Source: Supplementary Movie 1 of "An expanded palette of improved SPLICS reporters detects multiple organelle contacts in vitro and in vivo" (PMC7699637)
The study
The authors build split-GFP contact site sensors (SPLICS). Two non-fluorescent GFP pieces are placed on the facing membranes of two organelles, and green fluorescence is rebuilt where the membranes come close enough. They test the sensors in cultured cells, in rodent neurons and in living zebrafish embryos.

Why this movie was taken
It is the low-magnification time-lapse of the short-range (about 8-10 nm) sensor for endoplasmic reticulum-mitochondria contacts in a living animal. s1102t:GAL4 embryos were injected with a UAS plasmid carrying the sensor (pT2-DsRed-UAS-SPLICS-S-P2A), then anaesthetised, embedded in agarose and imaged by confocal microscopy at 24 h post fertilization, at room temperature. Single panel, green channel only (rebuilt GFP); the field contains four Rohon-Beard sensory neurons. For representative time-lapses the methods give 12-18 s between frames, 10 min in total; the exact interval here is not stated. No clock or scale bar is visible.

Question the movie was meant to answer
Where in these neurons is the contact signal found, and what, if anything, does it do over time?

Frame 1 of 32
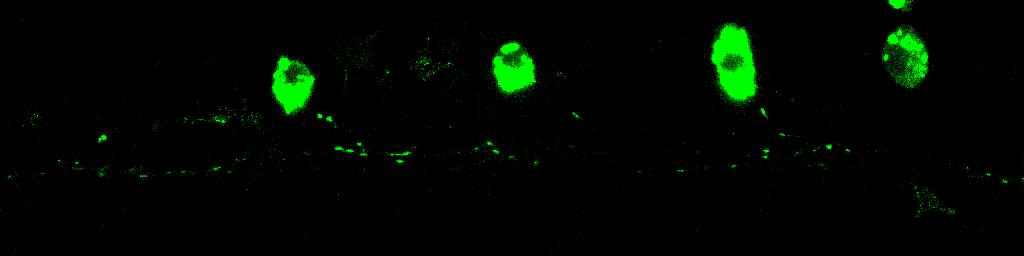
Four Rohon-Beard neurons, the early touch-sensing cells of the dorsal spinal cord, are expressing the sensor and have rebuilt GFP both in their cell bodies and far out along their axons. These cells normally send central axons lengthwise along the cord and a peripheral axon to the skin. Other work shows that ER runs as a continuous network into axons, while mitochondria are separate units, parked or carried along microtubules by kinesin and dynein. Where the two membranes come within about 10 nm, they exchange calcium and lipids, and ER tubules can mark sites of mitochondrial division.

Here the somata are packed with signal around a dim region, probably the nucleus, which fits a cytoplasm crowded with ER and mitochondria; three are too saturated to resolve single contacts, whereas the fourth shows separate patches. Along the thin processes below, contacts are sparse, discrete spots, some slightly elongated, strung in lines with dark gaps. That is expected if each spot needs a mitochondrion, though mitochondria themselves are unlabelled. Fainter stippled patches away from the axons may be background.

One frame cannot show whether axonal contacts are anchored or travelling. Because rebuilt split GFP is very stable, movement will be easier to interpret than loss.

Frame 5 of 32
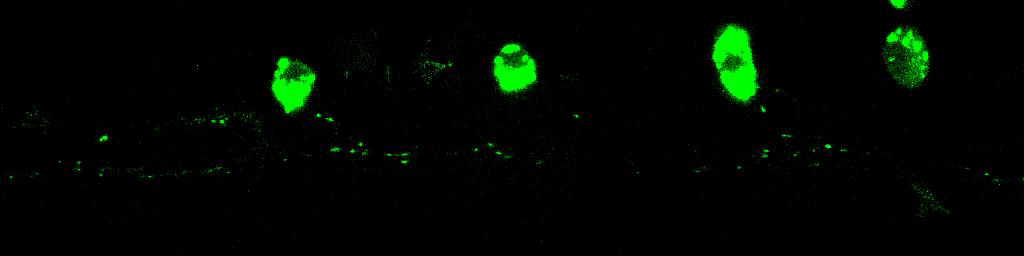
Most axonal ER-mitochondria contacts are holding their positions, as expected if the mitochondria under them are docked. The close pair below the third neuron, the bright contact further along that axon and the chain below the first neuron all stay within a small shift.

A few contacts travel. A faint spot on the axon between the second and third neurons advances toward the third by a little under half a soma width, slowing once; the next contact ahead creeps the same way by about a seventh of a soma width. On the tract beyond the first neuron, another faint contact edges the opposite way, away from that cell. A faint contact below the second soma slips toward the third neuron, then is back by frame 5. If each is the same spot throughout, mitochondria are probably being carried along microtubules without losing their ER apposition; ER tubules can slide or extend along with them. The direction relative to each spot's own soma, and so the motor, is unknown.

Just outside the third soma, an elongated contact becomes more compact and the next one looks beaded. Reorientation or focus could explain both, so neither demonstrates fission. The somata show no clear change, though saturation would hide small rearrangements in three of them.

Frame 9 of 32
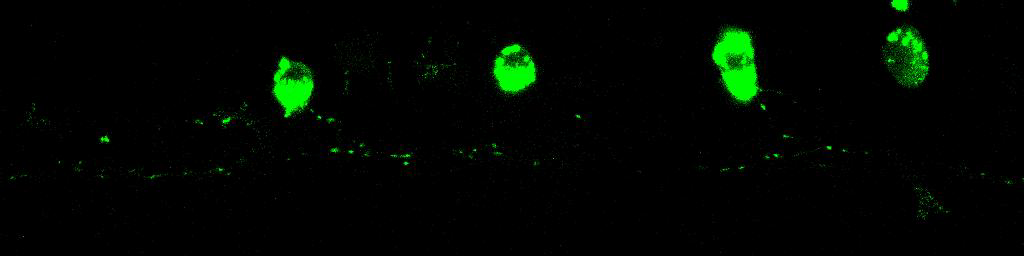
ER-mitochondria contacts now travel in both directions along the axons. The faint spot heading toward the third neuron advances by about three fifths of a soma width, most of it between frames 5 and 7, then slows almost to a halt, still well short of the next contact. On the tract beyond the first neuron, a faint contact runs the other way, away from that cell, by over a third of a soma width. Runs and near-stops like these fit mitochondria driven by microtubule motors and then docked or stalled, with the ER apposition carried along or continually remade. Opposite directions in different stretches of tract need not mean opposite motors, because the parent somata are unknown.

The close pair below the third soma, previously steady, now spreads apart. One contact slides along the axon, away from its partner, by roughly a quarter soma width, while the partner shifts only slightly. Because the two were already separate, this looks more like independent mobility than fission. Bright contacts on either side hold position, so whole-embryo drift cannot explain it.

The contact just outside the third soma lengthens and becomes compact again, so its earlier change in shape was probably reorientation or focus. The somata still show no clear reorganization.

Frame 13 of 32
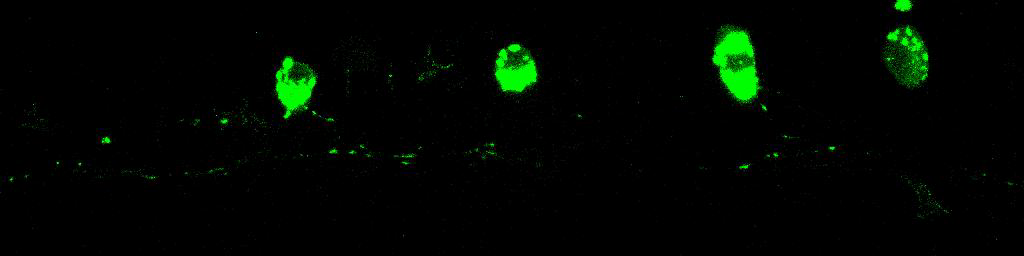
ER-mitochondria contacts between the second and third neurons now come together. The faint travelling contact starts up again and by frame 12 can no longer be told from the contact ahead of it. That contact had already brightened by frame 10, while the two were still apart, so the bright spot they leave is not simply their sum; a better-focused or enlarged contact is likely. Two mitochondria have probably come to lie side by side or end to end. Fusion is possible, but this marker at this resolution cannot show it, and fading of the faint contact is an alternative.

Beside the first soma, the inner of two contacts creeps toward the cell body in small steps, by about an eighth of a soma width, while the outer one barely moves. If this process belongs to that soma, the movement is retrograde, which would suggest dynein.

In three somata, patches of contacts stand out more clearly around the dim, probably nuclear, region. Their signal has been falling steadily since the start, so bleaching may be uncovering patches that saturation hid, with slow focal drift as well. Loss of focus could likewise explain the disappearance of a contact farther along the third axon, rather than membranes separating.

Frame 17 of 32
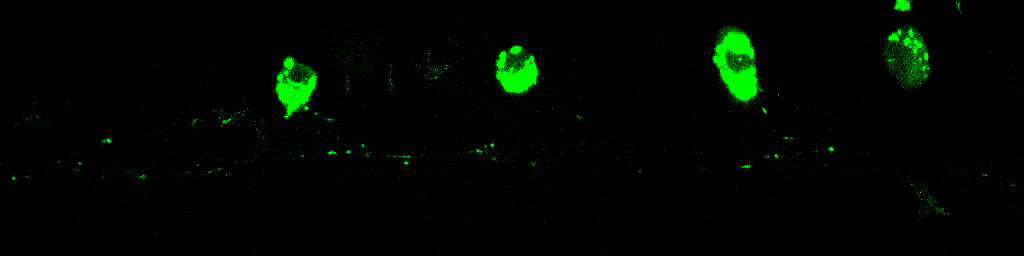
ER-mitochondria contacts now run away from the third neuron in two separate stretches of tract. Below the second neuron, one contact starts in a small cluster, brightens, moves toward the first neuron by roughly a quarter to a third of a soma width, mostly in two steps, then stops beside or on a contact already there. The contact just above it holds still, so tissue drift cannot explain the run. On the tract beyond the first neuron, a previously docked contact slides away from that cell by about a quarter of a soma width, accelerating late.

If each is one spot throughout, a motor has probably pulled its mitochondrion along microtubules, with the ER apposition kept or remade. The earlier traveller near the third neuron went the opposite way, so the tract carries contacts in both directions. Several Rohon-Beard axons may overlap here, so opposite directions need not mean opposite motors in one axon.

The contacts below the third soma and the chain below the first largely stay docked, as does the brightest contact beyond the first, off the main tract. The contact beside the first soma fades as a bump of signal appears at that soma's base; it may have entered the cell body or left focus. The somata show no other clear reorganization.

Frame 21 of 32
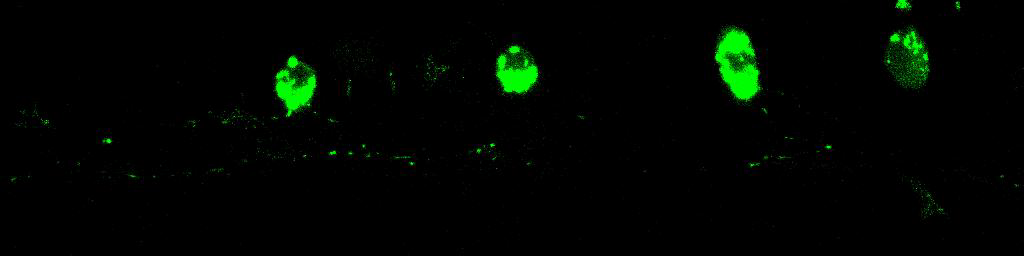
ER-mitochondria contacts on the third neuron's axon change shape as well as position. The brighter of the close pair below its soma dims, then spreads into a thin, slightly beaded line about a third of a soma width long, reaching toward the bright contact farther along; its neighbour holds place. The same rebuilt GFP is probably now spread over a longer interface, as if a motor were stretching a mitochondrion or an ER tubule were sliding along it. In cultured cells, the kinesin KIF5B pulls thin tubules from mitochondria mainly at ER contacts (PMC7478960). A contact moving during the scan, or a shift in focus, could look similar, and the marker shows neither organelle's outline.

The spot left when the first traveller met the contact ahead creeps on toward this pair by about a seventh of a soma width, in small steps, so whatever joined there moves as one unit. The bright far contact stays almost fixed, so bulk drift is unlikely.

Between the first and second neurons, a contact beneath an elongated one slips toward the second by about a tenth of a soma width, mainly in one step. A faint contact just below the second soma slips the other way by a similar amount. On the tract beyond the first neuron, the contact that was sliding away from that cell finishes its run, then stops. The somata show no sustained reorganization.

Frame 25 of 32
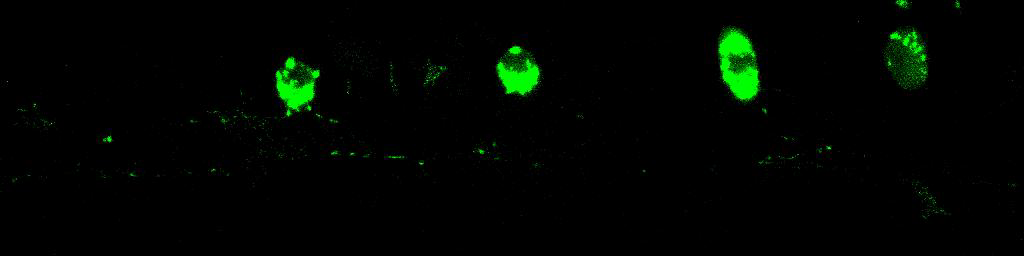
ER-mitochondria contacts in these axons also move by slow creep and can turn round. On the tract between the first and second neurons, the contact just below an elongated one slides toward the second neuron by about a fifth of a soma width, in small steps; the elongated one begins to shift the opposite way, while the chain nearer the first soma stays docked. A motor working against tethering or drag could produce the creep. Just below the second soma, the faint contact that had been slipping toward the first neuron stops near frame 22 and reverses toward the third, as a mitochondrion might if its kinesin and dynein alternate.

On the third neuron's axon, the creeping spot closes on its neighbour, and the stretched line lengthens to nearly half a soma width, then breaks up into beads and faint streaks. A faint contact that has long sat just short of the bright far one brightens sharply at frame 24, then dims. It was already there, so this is not the far contact dividing; a brief move into focus is likely, and a temporarily larger apposition is possible.

In the first soma, a rounded patch beside the dim region begins to bulge at the cell's edge, and the second projection at its base becomes clearer. Rearranging organelles or a focus change could explain both. Two contacts on the tract fade; given split GFP's stability, bleaching or defocus is likelier than membrane separation.

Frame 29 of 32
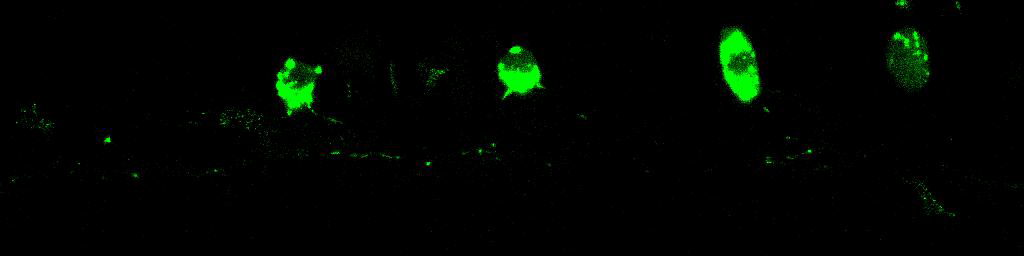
The brightest, longest-docked ER-mitochondria contact on the third neuron's axon lets go and travels. It holds still at first, lengthens back along the axon toward the contacts below the third soma, then shifts that way by nearly half a soma width in the last step. A motor has probably pulled its mitochondrion free, with the ER apposition kept. Brightening of the faint contact that sat beside it, as this one fades, is an alternative.

The stretched contact draws back into a shorter, compact spot by frames 26-28, so its lengthening was reversible. A faint thread now links it to the displaced contact, much as one flickered here around frame 9. This fits a narrow ER-mitochondria interface on one shared track, but does not show fission or fusion.

The creeping spot below the third soma moves the opposite way until it lies beneath its neighbour. The slow creeper between the first two neurons continues toward the second, and the contact that turned round below the second soma runs on toward the third by about a third of a soma width. The elongated contact near the creeper keeps shifting the other way, toward the first neuron, so tissue drift cannot explain these movements.

The second soma gains two pointed projections of signal at its base, first one, then both. They are probably axon roots containing contacts, coming into focus rather than growing.

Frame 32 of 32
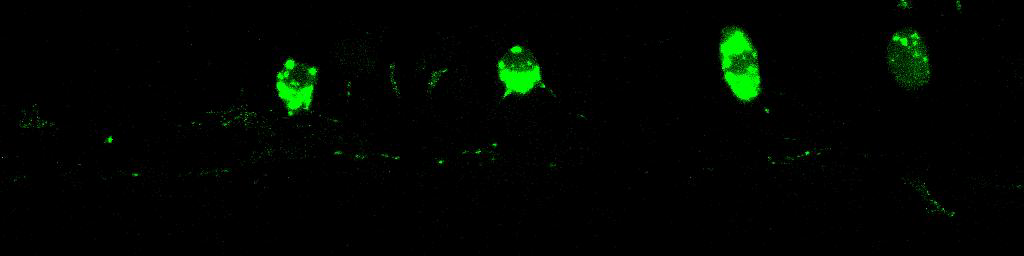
Axonal ER-mitochondria contacts end the movie as a mixture of movers and docked units. The slow creeper between the first two neurons advances in every frame, about a third of a soma width in all, toward a cluster below the second soma that stays put. Such sustained one-way travel fits a motor carrying the mitochondrion with its apposition kept or remade. The contact displaced along the third neuron's axon stays almost fixed, so its mitochondrion has probably docked again; the faint thread still runs through it.

In the first soma, a rounded patch beside the dim region edges inward by roughly a seventh of a soma width while the opposite patch holds. Limited organelle rearrangement or a change of focus could explain this. A small bead appears in the second soma's projection, possibly a contact in an axon root.

Over the movie, contacts are dense in somata and sparse along axons, where most stay anchored and a few travel both ways along the tract. Neither fission nor true contact loss is demonstrated.

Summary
ER forms a continuous network reaching into Rohon-Beard axons, while mitochondria are separate units that motors carry or tethers hold. The sensor rebuilds GFP where the two membranes come within about 10 nm. Contacts filled the somata around a dim, probably nuclear, region and were sparse along axons, where most stayed docked. Times are frame numbers, as no clock is shown.

One contact moved toward the third neuron from frame 1, slowed by frame 9, and merged optically with the contact ahead by 12; that joint spot then crept on together, over half a soma width by 32. Beyond the first neuron, one contact ran away from that cell in frames 1-10 and another in 13-19. One below the second neuron ran toward the first by 17. A faint contact below the second soma slipped toward the first neuron, turned round near frame 22, and ran toward the third. A contact below the third soma stretched into a thin line from about 20, then drew back by 26-28. A creeper between the first two neurons moved from about frame 19 and was still advancing at 32, nearly a soma width from its start. The long-docked contact on the third axon shifted back nearly half a soma width by 29, then stopped. Motor-driven mitochondria keeping or remaking their ER apposition probably explain these movements.

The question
The contact signal lies densely in the somata and as discrete spots along the axons (frame 1). Over time, most axonal contacts hold position while a few travel in both directions, by runs, pauses, slow creep and at least one reversal (frames 1-32); neighbouring contacts that stay put argue against bulk drift, which is only about an eighth of a soma width over the movie. Later work with this sensor in the same neurons found a similar mix, about 14% of contacts motile (PMC11950385). The movie answers location clearly and dynamics partly. Without an organelle marker, it cannot itself show that mitochondria carry the contacts, and overlapping axons leave anterograde and retrograde undefined. Total signal falls by nearly a third, and many axonal spots are dimmer or gone by frames 25-32; bleaching, focus drift or movement out of plane could explain that. The rebuilt GFP is poorly reversible and takes time to form (PMC5988678), so membrane separation and very brief contacts are hard to judge, and saturation hides dynamics in the somata.

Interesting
First, a long-docked contact moved abruptly (frames 28-29), another crept steadily (19-32), and a third reversed (17-32). This could reflect release from an anchor, a motor pulling against tethering, and a switch between opposing motors. The displacements are fairly certain, the mechanism is not. Faster imaging with mitochondrial and microtubule markers, plus disruption of the anchor syntaphilin or of Miro, would test it.

Second, a contact spread into a thin line and drew back (frames 20-28), and the bright contact later lay along a faint thread (29-32). A motor may pull a thin mitochondrial tubule at the contact, as KIF5B does in cultured cells (PMC7478960), or an ER tubule may slide along a mitochondrion; moderate to low confidence, since movement during scanning or focus could mimic it. Super-resolution imaging of both organelles, or correlative electron microscopy, could decide.

Third, in the first and second somata, contact signal is heaviest on the side facing the axon tract, with the dim region opposite. This could mean organelles are concentrated near axon exits, or just an off-centre nucleus. Confidence is low because of saturation; lower-gain three-dimensional stacks with nuclear, ER and mitochondrial markers would test it.

